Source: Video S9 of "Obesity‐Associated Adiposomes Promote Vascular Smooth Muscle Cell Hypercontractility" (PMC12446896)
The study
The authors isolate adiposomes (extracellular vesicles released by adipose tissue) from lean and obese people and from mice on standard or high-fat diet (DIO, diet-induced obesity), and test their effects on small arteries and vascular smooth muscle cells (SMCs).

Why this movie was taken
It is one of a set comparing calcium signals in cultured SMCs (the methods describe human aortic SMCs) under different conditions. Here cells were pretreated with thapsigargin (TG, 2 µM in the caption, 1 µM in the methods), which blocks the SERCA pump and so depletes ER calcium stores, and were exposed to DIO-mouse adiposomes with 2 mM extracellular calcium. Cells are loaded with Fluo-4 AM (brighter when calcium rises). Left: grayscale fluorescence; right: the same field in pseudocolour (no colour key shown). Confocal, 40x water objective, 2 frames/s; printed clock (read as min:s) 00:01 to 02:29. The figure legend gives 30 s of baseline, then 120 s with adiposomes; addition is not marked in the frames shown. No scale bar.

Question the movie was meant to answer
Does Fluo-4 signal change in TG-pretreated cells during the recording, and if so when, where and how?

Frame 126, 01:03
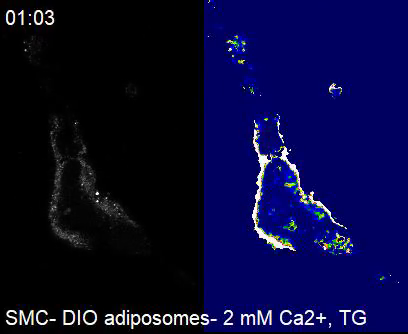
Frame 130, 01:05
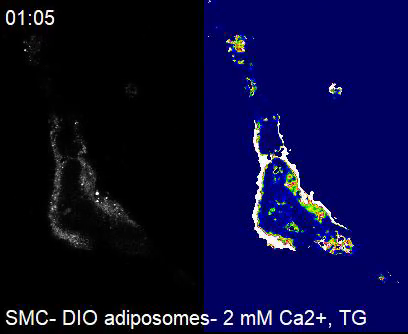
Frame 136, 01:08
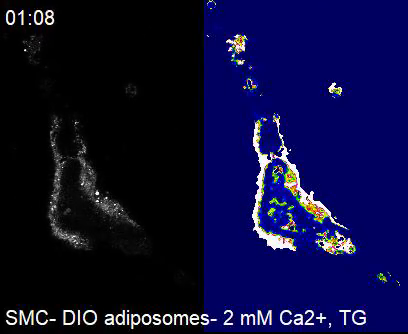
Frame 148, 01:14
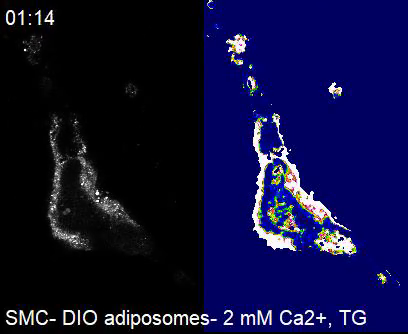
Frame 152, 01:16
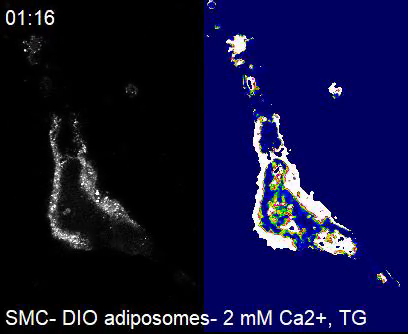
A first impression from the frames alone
The second part of the calcium rise switches on and off as one reversible component. Seen (values from the notes): Fluo-4 pauses near 2.6 times its 00:53 level at 01:09-01:12, climbs to about sixfold, holds for about 5 s, then falls and stops abruptly near 2.6-fold at 01:34. It returns to almost the same level at which it had paused. The margins, processes and interior switch together, with no front. Inference: a lasting first component may carry a second one that turns on for about 20 s. A depolarised 'up state' opening voltage-gated calcium channels would act on the whole membrane at once and could end abruptly, which graded Orai entry explains less easily. Two levels that match once in one cell may be coincidence, and a temporary focus or gain change would also return to its starting level.

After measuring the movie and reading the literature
The brightness pulse includes objects outside the cell
The cell's two-step brightening and return are really in this one recording, but a separate disc and the background outside the cell brighten and dim with it, so the pulse is somewhat more likely a change in the imaging light than a calcium channel switching on and off.

What would settle this is missing: a bead or calcium-insensitive dye in the field, a laser record, a voltage record. What follows is one pulse in one cell.

The first reader described it correctly. After store depletion the Fluo-4 signal rises at about 01:00, slows near 2.6 times its earlier level, climbs to about sixfold, and returns to about 2.6-fold by 01:34. The two levels match within 15% in 8 of 9 cell regions, and both switches occur across the cell within about two seconds.

The difficulty is what else switches. I listed objects separate from the cell body using only frames before the pulse. All three usable ones rise and fall with the second step. One, a disc well away from the cell, copies the entire trace: slope 0.99, 4% scatter, no lag. The other two, an object at the frame edge and the tip of a process, take little part in the first rise, and the edge object's fold changes differ. Far background also follows the cell (r 0.92), unlike in four comparison movies (0.47 or less). Compression does not explain this: brightening the cell alone leaves the far background unchanged, whereas dimming the peak frames 2.3-fold roughly restores its level before and after the pulse. A voltage change in one cell's membrane does not predict any of it.

Detector gain fails a noise test. Focus is unlikely because the image drifts one way, although fine contrast dips at the peak. A temporary change in excitation or optical coupling fits best for the second step. That cause is inferred.

Several measurements count against me. Only one of three objects copies exactly. Background particles are more numerous at the peak than scaling predicts. Small specks lit during the pulse also occur at other times. Fragments in Video S5 brighten with their cell, one closely, so the disc could carry a true response. The first rise begins when that in Video S8 does, and it varies between regions, so real calcium entry may well lie beneath.

None of the five other movies opened shows a returning second step; no second thapsigargin-treated cultured cell is supplied. The paper reports robust transients after thapsigargin and leaves the channel open; its Figure S5 traces could not be displayed. Depolarisation-driven calcium entry in vascular muscle is established, with voltage and blockers (PMC7695684).

I put an illumination or coupling change at 60%, real calcium at 35% including about 5% for a voltage-gated up state, and gain or focus at 5%.

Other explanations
1. Real calcium change, the disc being a bleb or process joined out of plane or itself responsive: about 35%. For: onset as in S8; S5 fragments respond; first rise differs between regions and objects; noise falls as for more photons. Against: zero-lag, slope-0.99 copying by the disc; background tracking that the compression control does not produce from a brighter cell alone.
1a. Within that, a depolarised up state opening voltage-gated channels: about 5%. Untested: no voltage record, no blocker. Uniformity would fit store-operated or non-selective entry equally.
2. Detector gain or display rescaling: about 2%. Multiplying shoulder or post frames and recompressing at quality 40-95 keeps relative variance at 0.045-0.068; the real peak is 0.018 (original values).
3. Focus excursion: about 3%. Image similarity drifts one way (shoulder-peak 0.972, peak-post 0.978, shoulder-post 0.942), outline area 3342/3358/3381. Against my reading: fine contrast does go out and back (0.654, 0.524, 0.634), which lower noise would explain but mild defocus could too.
4. Splice, repeats, bleaching, saturation: not supported. The frame-242 jump lies outside the pulse; S8 and S10 show one at frame 251.

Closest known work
Nearest, PMC7695684 (opened, passages): Kv7 block in A7r5 and human artery muscle cells causes depolarisation and L-/T-type calcium oscillations, reversible on washout. Same: depolarisation-driven entry; differs: voltage and blockers measured, no thapsigargin, no single on-off step. 
PMC12446896 (source, opened): same movie; reports a TG-resistant, Ca-dependent rise. 
PMC5872157 (opened, passages; review): STIM1 binds both Orai1 and CaV1.2 in vascular muscle, so the routes are already linked. 
PMC5972809 and PMC7318612 (search abstracts only): store depletion and NCX reversal; z-motion artefacts in functional imaging. 
Left as new: only the description of matching levels in one cell, and that off-cell signal shares the pulse. Neither is a biological finding.

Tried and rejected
Detector gain, focus, splices and saturation tested; none explains the pulse well, though fine contrast dips at the peak. The stationary specks of a check had been picked at the peak; the unbiased window count shows such specks at other times and in other movies, so I no longer lean on them. Particle tracking across the pulse gave too few tracks. Real video recompression was impossible (no encoder); JPEG was used instead and lacks inter-frame coding. Figure S5 could not be displayed. Searches found no report of this two-level pulse.

